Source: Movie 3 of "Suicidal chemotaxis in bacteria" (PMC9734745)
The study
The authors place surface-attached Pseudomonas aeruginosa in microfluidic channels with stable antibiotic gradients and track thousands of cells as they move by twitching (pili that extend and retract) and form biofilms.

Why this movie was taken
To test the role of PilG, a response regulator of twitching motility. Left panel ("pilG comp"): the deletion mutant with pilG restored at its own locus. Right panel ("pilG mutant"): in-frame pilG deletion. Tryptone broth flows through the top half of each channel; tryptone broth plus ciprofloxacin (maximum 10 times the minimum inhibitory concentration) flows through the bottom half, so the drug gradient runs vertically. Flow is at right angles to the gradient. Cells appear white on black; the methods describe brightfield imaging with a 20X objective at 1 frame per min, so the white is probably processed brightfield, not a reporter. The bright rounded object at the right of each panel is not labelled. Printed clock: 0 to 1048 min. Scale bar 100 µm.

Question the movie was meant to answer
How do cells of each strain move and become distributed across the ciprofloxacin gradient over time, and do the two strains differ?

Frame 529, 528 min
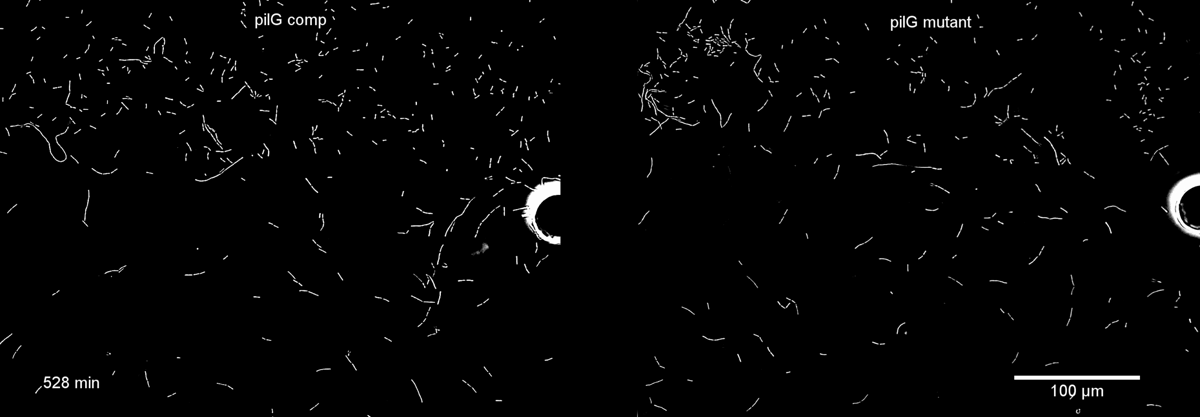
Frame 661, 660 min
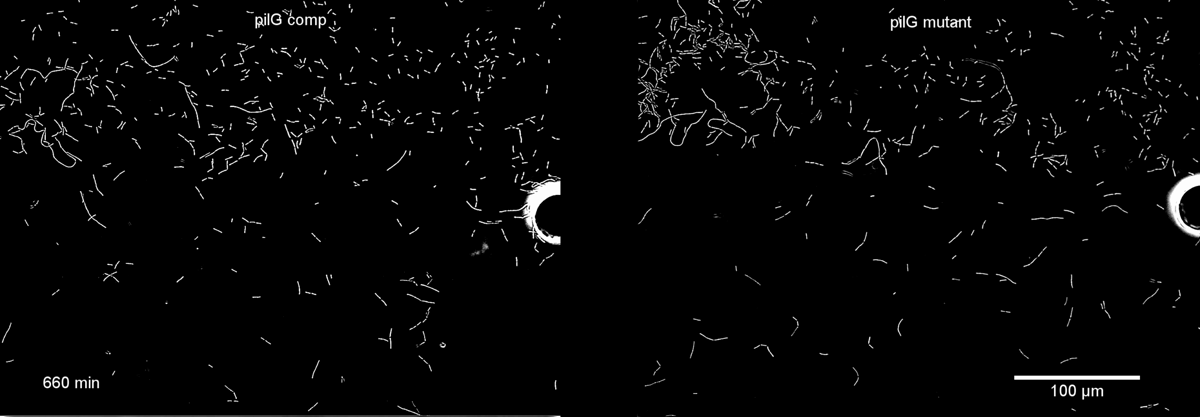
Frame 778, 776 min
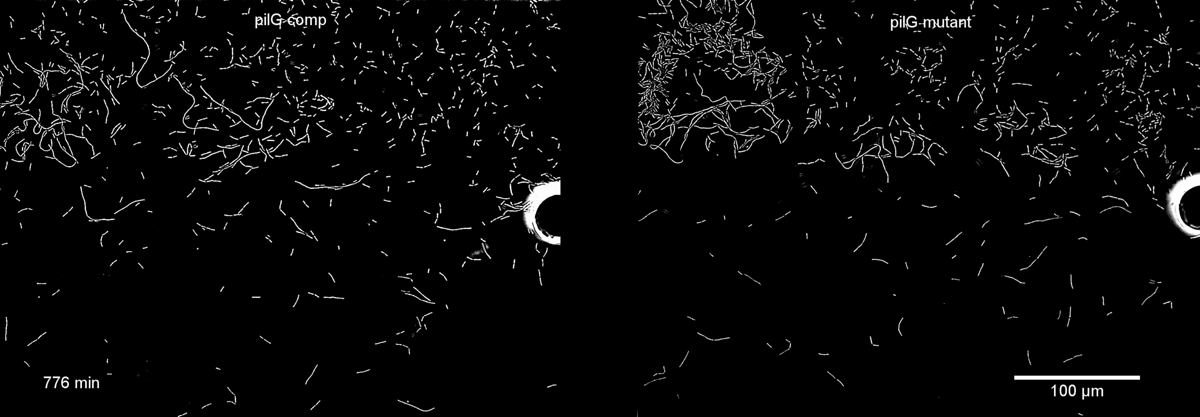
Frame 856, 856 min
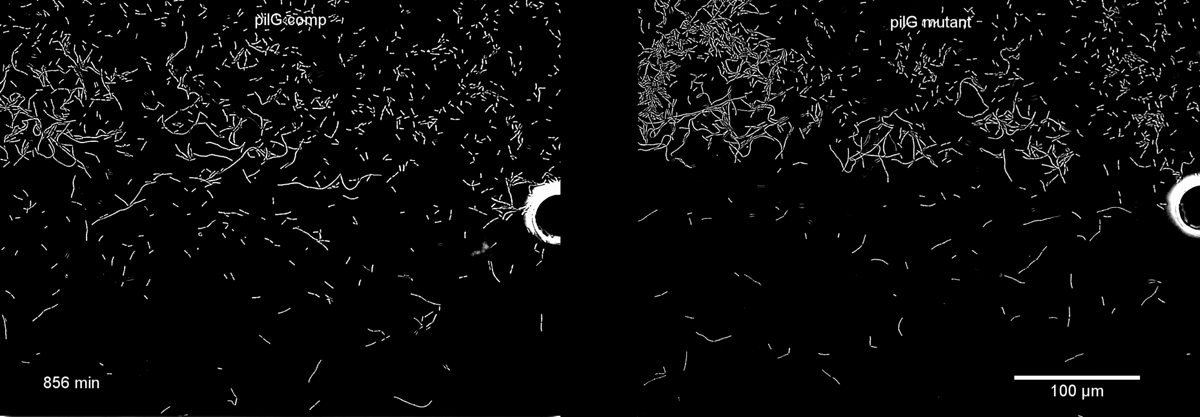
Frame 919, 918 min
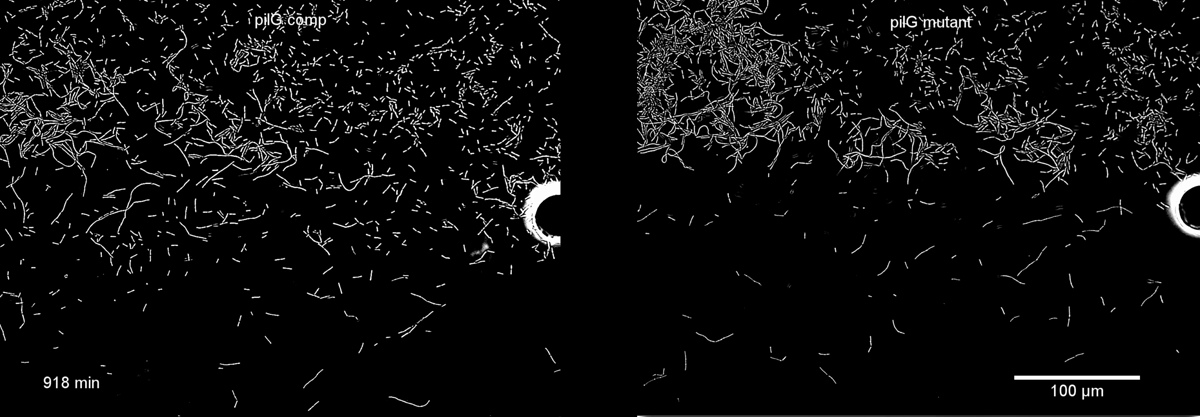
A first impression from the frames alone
Movement toward the antibiotic appears only after the band is crowded. In the frames, this zone first thins out (about 396-660 min), then refills from about 718 min and is densely populated by 1048 min. My tracking notes found no preference for the drug through 528 min, a first hint near the edge by 660 min, and a two- to threefold excess toward ciprofloxacin afterwards. A fixed response to the drug gradient should have been present from the start. Inference: the bias may need high density, a secreted or lysis-derived cue, nutrient depletion, or a gradual physiological switch. Blocked return paths into the crowd could mimic it.

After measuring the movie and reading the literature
Bacteria turn toward antibiotic only after hours
Surface-crawling bacteria at first show no preference in an antibiotic gradient and hours later move mostly toward the drug, a gradual delay that the source paper already reports and plots for this strain and that local crowding alone does not seem to explain.

What I could not test comes first. Seeding density, drug timing and conditioned medium cannot be varied in a finished movie, and exposure time and total population rise together in the single recording of this strain. The cause of the delay is therefore untested here.

What is seen is clear. In the complemented strain, the drug-exposed zone thins and then refills. Movers there went toward versus away from ciprofloxacin 32:43 in the first 264 min and 45:35 from 264 to 528 min, then 43:15 to 776 min and 197:39 afterwards, counting each of 449 tracks once. The rise is gradual; the change-point interval runs from 304 to 796 min, and the windows either side of 528 min do not differ at matched density.

The "only after crowding" reading is not supported for near neighbours. At 0.8-3% local coverage, tracks shifted from 28:31 (264-528 min) to 29:9 (528-776 min), p=0.006, and within each epoch denser surroundings did not raise the bias. The support has limits: the shift is not seen below 1% coverage, where there are 22 tracks, is not significant at 3-6% or in the right-hand half, and the density effect is loosely bounded. Reversals favour correction of away-moving cells strongly after 776 min and only marginally before.

Other movies agree on the late bias but not fully on the early neutrality. Movie 1 had 29:7 toward the drug in its first 200 min, fell to 6:5, then reached 27:2; Movie 4 drug-only also had an early excess. I cannot explain those early counts. The pilG mutant, meant as a negative control, reached 16:4 in the last window, so some passive outflow late on is not excluded.

The source paper already reports the finding. Fig. S10B plots the delay for this experiment, with onset near 7.5 h. Fig. S11 shows the drug-zone band forming after about 10 h in WT and not in the mutant. The text calls the response delayed, and Figs 1C, 2 and S12 supply the no-drug, nutrient and supernatant tests, with supernatant shortening the delay. So a soluble accelerator has support from the authors, a gradual physiological switch is an inference, and local crowding is unlikely. What remains as mine is a small density-matched check in one recording.

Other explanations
Soluble or population-wide cue as a necessary trigger (15%): for, supernatant speeds onset; a cue need not follow local coverage, so my density matching does not exclude it. Against, supernatant alone repels (Movie 4, 12:32 and 15:33 at 100-300 min).
Passive outflow of persistent walkers from a growing dense band (10%): for, the late mutant excess of 16:4 could be this. Against, clear reversal asymmetry after 776 min and the paper's no-drug control (Fig. 1C, n=8138).
Local crowding or blocked return paths (7%): against, within-epoch density halves and no bias in the denser upper band at 528-776 min (203:203 segments). Not excluded as an addition to the latest frames.
Nutrient depletion (2%): cells move toward drug against an imposed nutrient gradient (Fig. 2A, S12A).
Tracking artefact (1%): robust to thresholds, little drift.

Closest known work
PMC9734745 (source, opened): same strain, delay and bias, with the supernatant effect. What is left is only a density-matched single-cell check.
PMC11371657 (opened by keyword passages): twitching chemotaxis by spatial sensing, rare reversals, in succinate; same motility mode, only method passages returned, no antibiotic delay seen.
PMC10519157 (abstract opening only): PilG and PilH in twitching polarity.
PMC6739362 (abstract opening only): surface attachment sensitises quorum sensing; possible cue route, not chemotaxis.
The authors' 2016 twitching chemotaxis paper is cited, was not found by search and was not read.

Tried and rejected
Cell length as predictor of early bias: large-object segments 34:17 at 264-528 min, but one vote per track by major axis showed none (p=0.77, 0.72); a full-depth area split at 400-528 min gave p=0.046, one of many splits, not relied on.
A sharp switch at 528 min: rejected.
Midpoint binning, which favours outflow: replaced by start position, same result.
Mutant reversal fractions: few movers, inflated by jitter.
Uniform early neutrality across movies: contradicted by Movie 1's 29:7 at 0-200 min; cause not determined.

